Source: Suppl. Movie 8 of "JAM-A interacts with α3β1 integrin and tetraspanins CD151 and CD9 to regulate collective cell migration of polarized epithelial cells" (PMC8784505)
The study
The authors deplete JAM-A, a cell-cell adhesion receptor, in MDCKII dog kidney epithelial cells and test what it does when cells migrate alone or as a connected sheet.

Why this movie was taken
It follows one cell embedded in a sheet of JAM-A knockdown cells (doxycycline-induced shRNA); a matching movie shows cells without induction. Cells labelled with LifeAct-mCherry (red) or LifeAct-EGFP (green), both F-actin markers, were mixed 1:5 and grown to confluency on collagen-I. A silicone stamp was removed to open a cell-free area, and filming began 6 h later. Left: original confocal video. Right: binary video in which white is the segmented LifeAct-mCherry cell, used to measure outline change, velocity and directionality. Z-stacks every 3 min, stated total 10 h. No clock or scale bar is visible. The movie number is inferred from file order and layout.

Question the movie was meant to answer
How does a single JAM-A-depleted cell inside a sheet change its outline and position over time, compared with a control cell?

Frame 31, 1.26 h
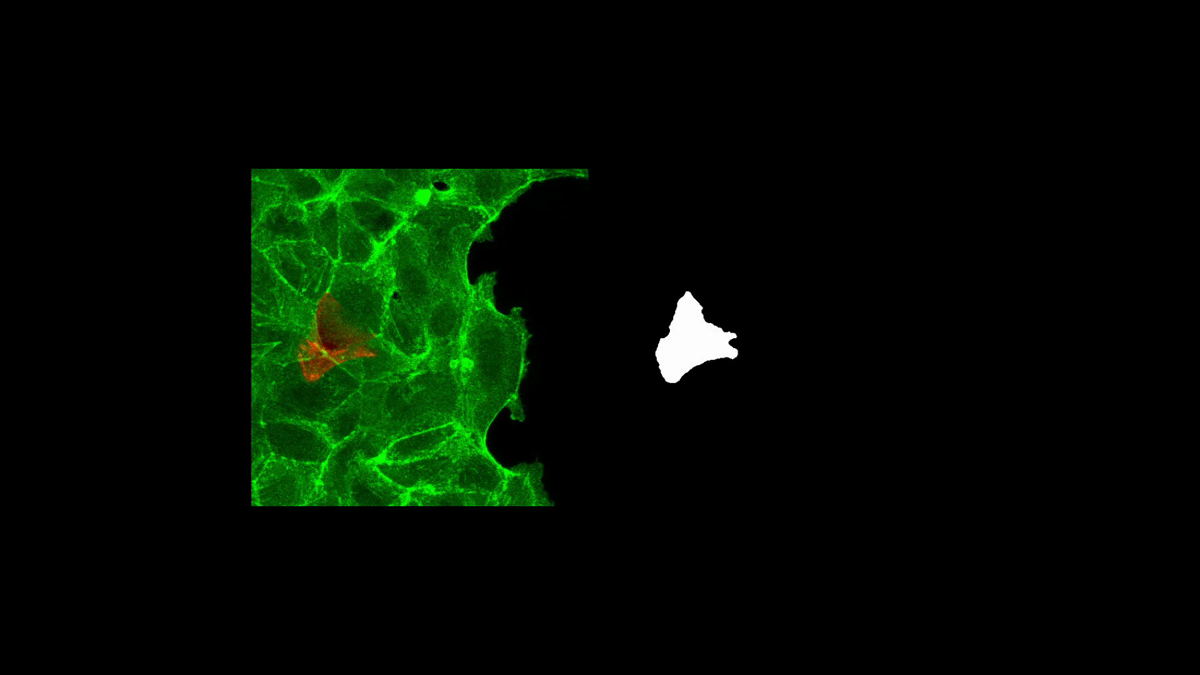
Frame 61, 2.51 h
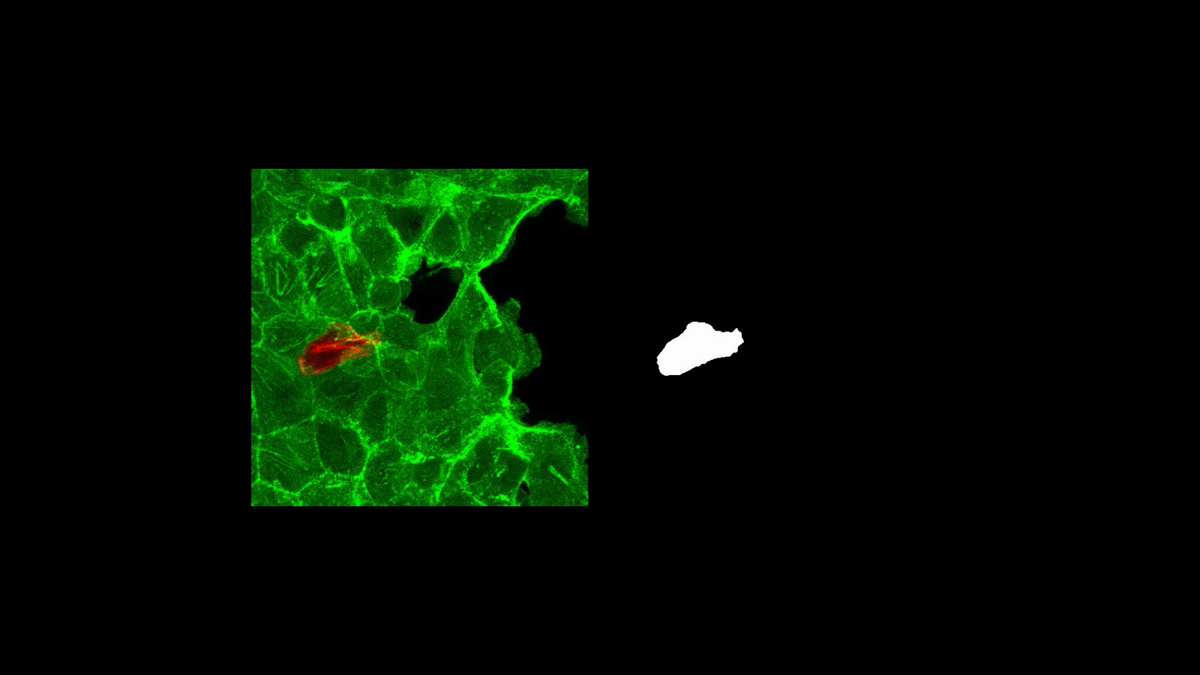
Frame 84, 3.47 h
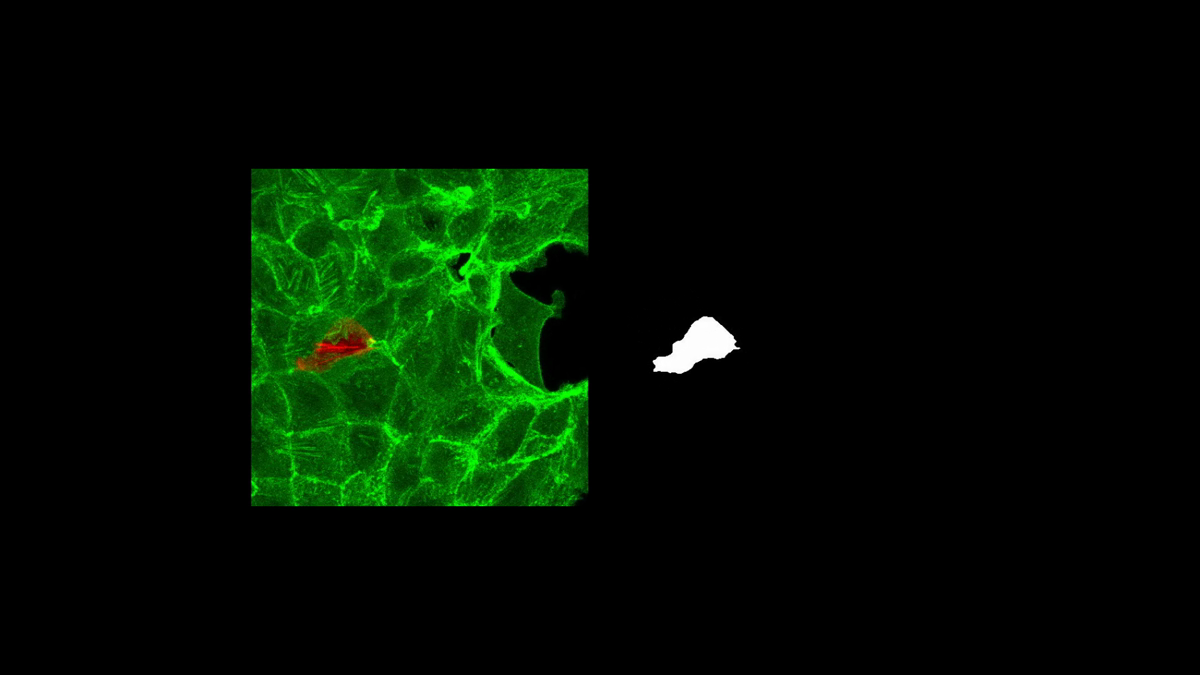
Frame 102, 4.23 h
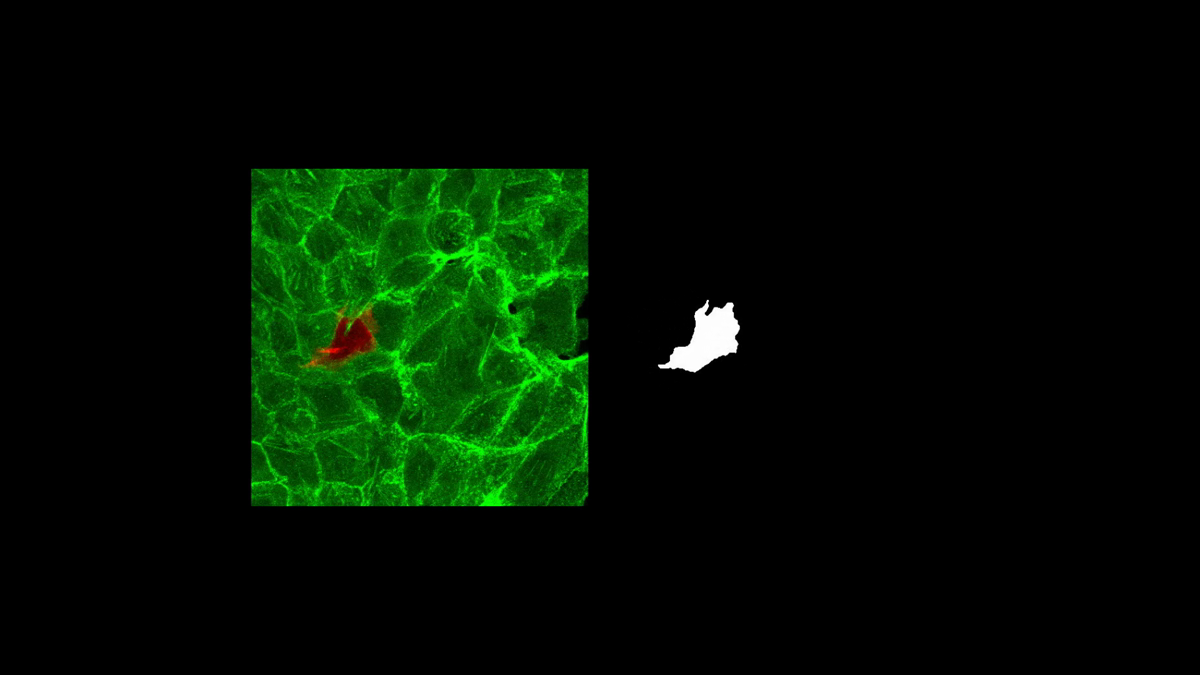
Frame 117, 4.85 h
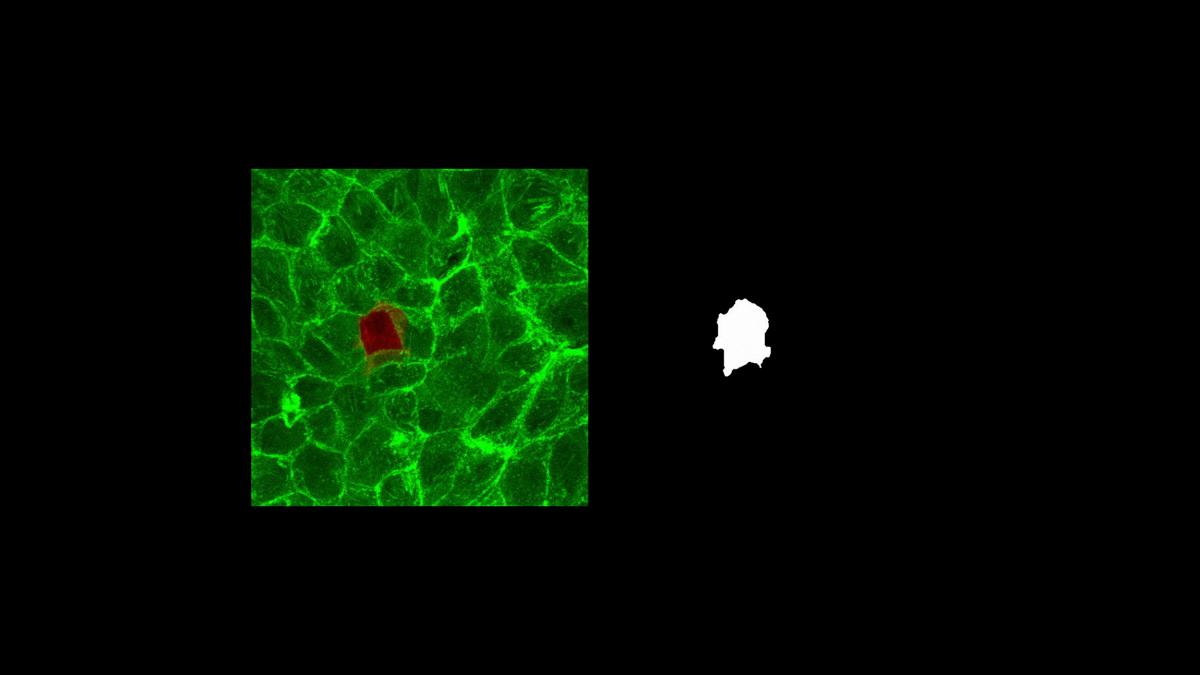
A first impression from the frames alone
The leader-follower slit opens close to where a probable division took place at the free edge. Seen: the broad lobe retracts by about 1.5 h, an oval cell bulges out, two rounded bodies replace it at 1.97 h, ruffled spreading resumes, and from about 2.6 h a slit opens at nearly the same place behind the new leader. Established: dividing cells must remodel junctions with neighbours and between daughters; JAM-A has been linked to spindle orientation in epithelial cells. Inference: the leader may be a daughter, and the slit may be a freshly remade junction that fails when the daughter protrudes. This links division to leader emergence and cohesion failure, which the notes treat separately.

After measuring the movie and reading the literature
A freshly divided edge cell leads, then tears
In a single event in one film of JAM-A-depleted kidney cells, a cell at the sheet's edge rounds up and divides, a probable daughter crawls forward as the new front cell, and a temporary hole opens between it and the cell behind, near where the rounded mother had already pulled away.

This rests on one edge division in one movie. Three things could not be tested: the leader's lineage, the strength of the contact that opens, and any role of JAM-A.

What is seen is clear. At the free edge ahead of the red cell, a broad cell withdraws its lamella, rounds up, shows a faint midline band at frame 46 and is two equal bodies by frame 48. The bodies flatten by 52-55. One of two small cells left in their place sends out a large lamellipodium at 57-60 and becomes the front cell. A slit behind it starts as a few dark pixels at 61-63, peaks at 1004 px at frame 75 and is gone by 84, with small reopenings later. It is true background. Every third frame is a repeat, so there are 160 unique images and the stated hours may be stretched by a quarter.

Two details change the first reading. The slit is not the junction between sisters; that border stays closed. It opens between leader and follower, starting at their corner with the lower cell. And the mother had already pulled away there: a gap lay behind her from frame 40, before cytokinesis, fell below detection at 52-60, and the slit began about 15 px away, uncorrected for sheet movement. A second, larger hole opens from frame 43 around another rounded cell that probably divides.

Several results go against a special role for division. Three of three interior divisions in other movies, two knockdown and one probable control, open no gap. Other holes in this movie have no clear division beside them. The lamellipodium comes before the slit, as in an ordinary traction tear. None of five other movies shows such a slit, but I noticed no free-edge division in them, so they do not test the idea. The leader's descent is inferred, because shapes change fast at frames 52-57.

The searched text of the paper does not mention division or holes in the sheet, and Fig. 3C plots only the red cell. The nearest paper I opened links JAM-A to spindle orientation in MDCK cells; rounding force and weaker mitotic junctions are known from abstracts. What is left as new is one sequence: edge division, probable daughter leader, slit near the mitotic gap. Rounding plus traction in a stretched sheet explains it. It is worth counting, not worth a claim.

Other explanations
1. Ordinary traction tear, whatever the cell history. For: a thick actin bundle lines the follower side of the slit; the lamellipodium precedes the slit; several holes here have no division. Against: the site lies near the earlier mitotic gap, but this is one coincidence in a small region. About 50%, and it can act together with the best explanation.
2. The leader is a neighbour that crawled over or under the daughters. For: the ambiguous remodelling at frames 52-57. Against: at 55 two small contiguous cells lie in the daughters' place and the lamellipodium grows from one. About 25%.
3. The daughter-daughter junction fails. Against: that border stays closed while the slit opens on the leader-follower side. About 5%.
4. Blebbing or apoptosis. Against: equal bodies, orderly split, re-spreading. About 3%.
5. Focus, threshold or duplicate-frame artefact. Against: background intensity, more than ten unique images, smooth edge movement. About 1%.

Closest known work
Nearest opened paper: PMC4560831 (by passage). Same receptor and cell type: JAM-A controls planar spindle orientation in MDCK cells, and mitotic MDCK cells round up and are overlapped by neighbours. Differs: no free edge, leader or hole in the passages returned. Left as new: only the single sequence of edge division, probable daughter leader and a slit near the earlier mitotic gap.
PMC6110746 (opened; no match for division, mitosis, mitomycin, cell cycle or rupture): by its abstract, pulling followers select leaders at the MDCK margin. Same: leader-follower forces. Differs: no lineage.
PMC4696517 (abstract only): rounding MDCK cells can deform micropillar confinement. Differs: no gap to neighbours or leader.
PMC7132200 (abstract only): E-cadherin falls during mitotic rounding in Drosophila epithelium. Differs: no migration.
PMC7383227 (abstract only): JAM-A depletion raises mechanical tension on ZO-1. No division or holes in the abstract.
PMC13154952 (abstract only): adhesion-molecule turnover needed for extrusion, mitosis and collective migration.

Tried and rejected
Rejected: failure of the daughter-daughter junction (border stays closed). Rejected: duplicate-frame or threshold artefact. Tried: automatic hole comparison in five other movies; none found, but no edge division was noticed there and brightness differs. Tried: three interior divisions elsewhere; none opened a gap, which goes against division as a general cause. Tried: an edge cell in control movie 7 that looked rounded at coarse sampling; closer views show ruffling. Rejected: division as the only cause of holes. Not done: a full census of divisions in the main movie or of edge divisions in the 40-50 videos per condition behind Fig. 3. Literature searches on division, leader and gap gave no direct match, but the index covers titles and abstracts only.

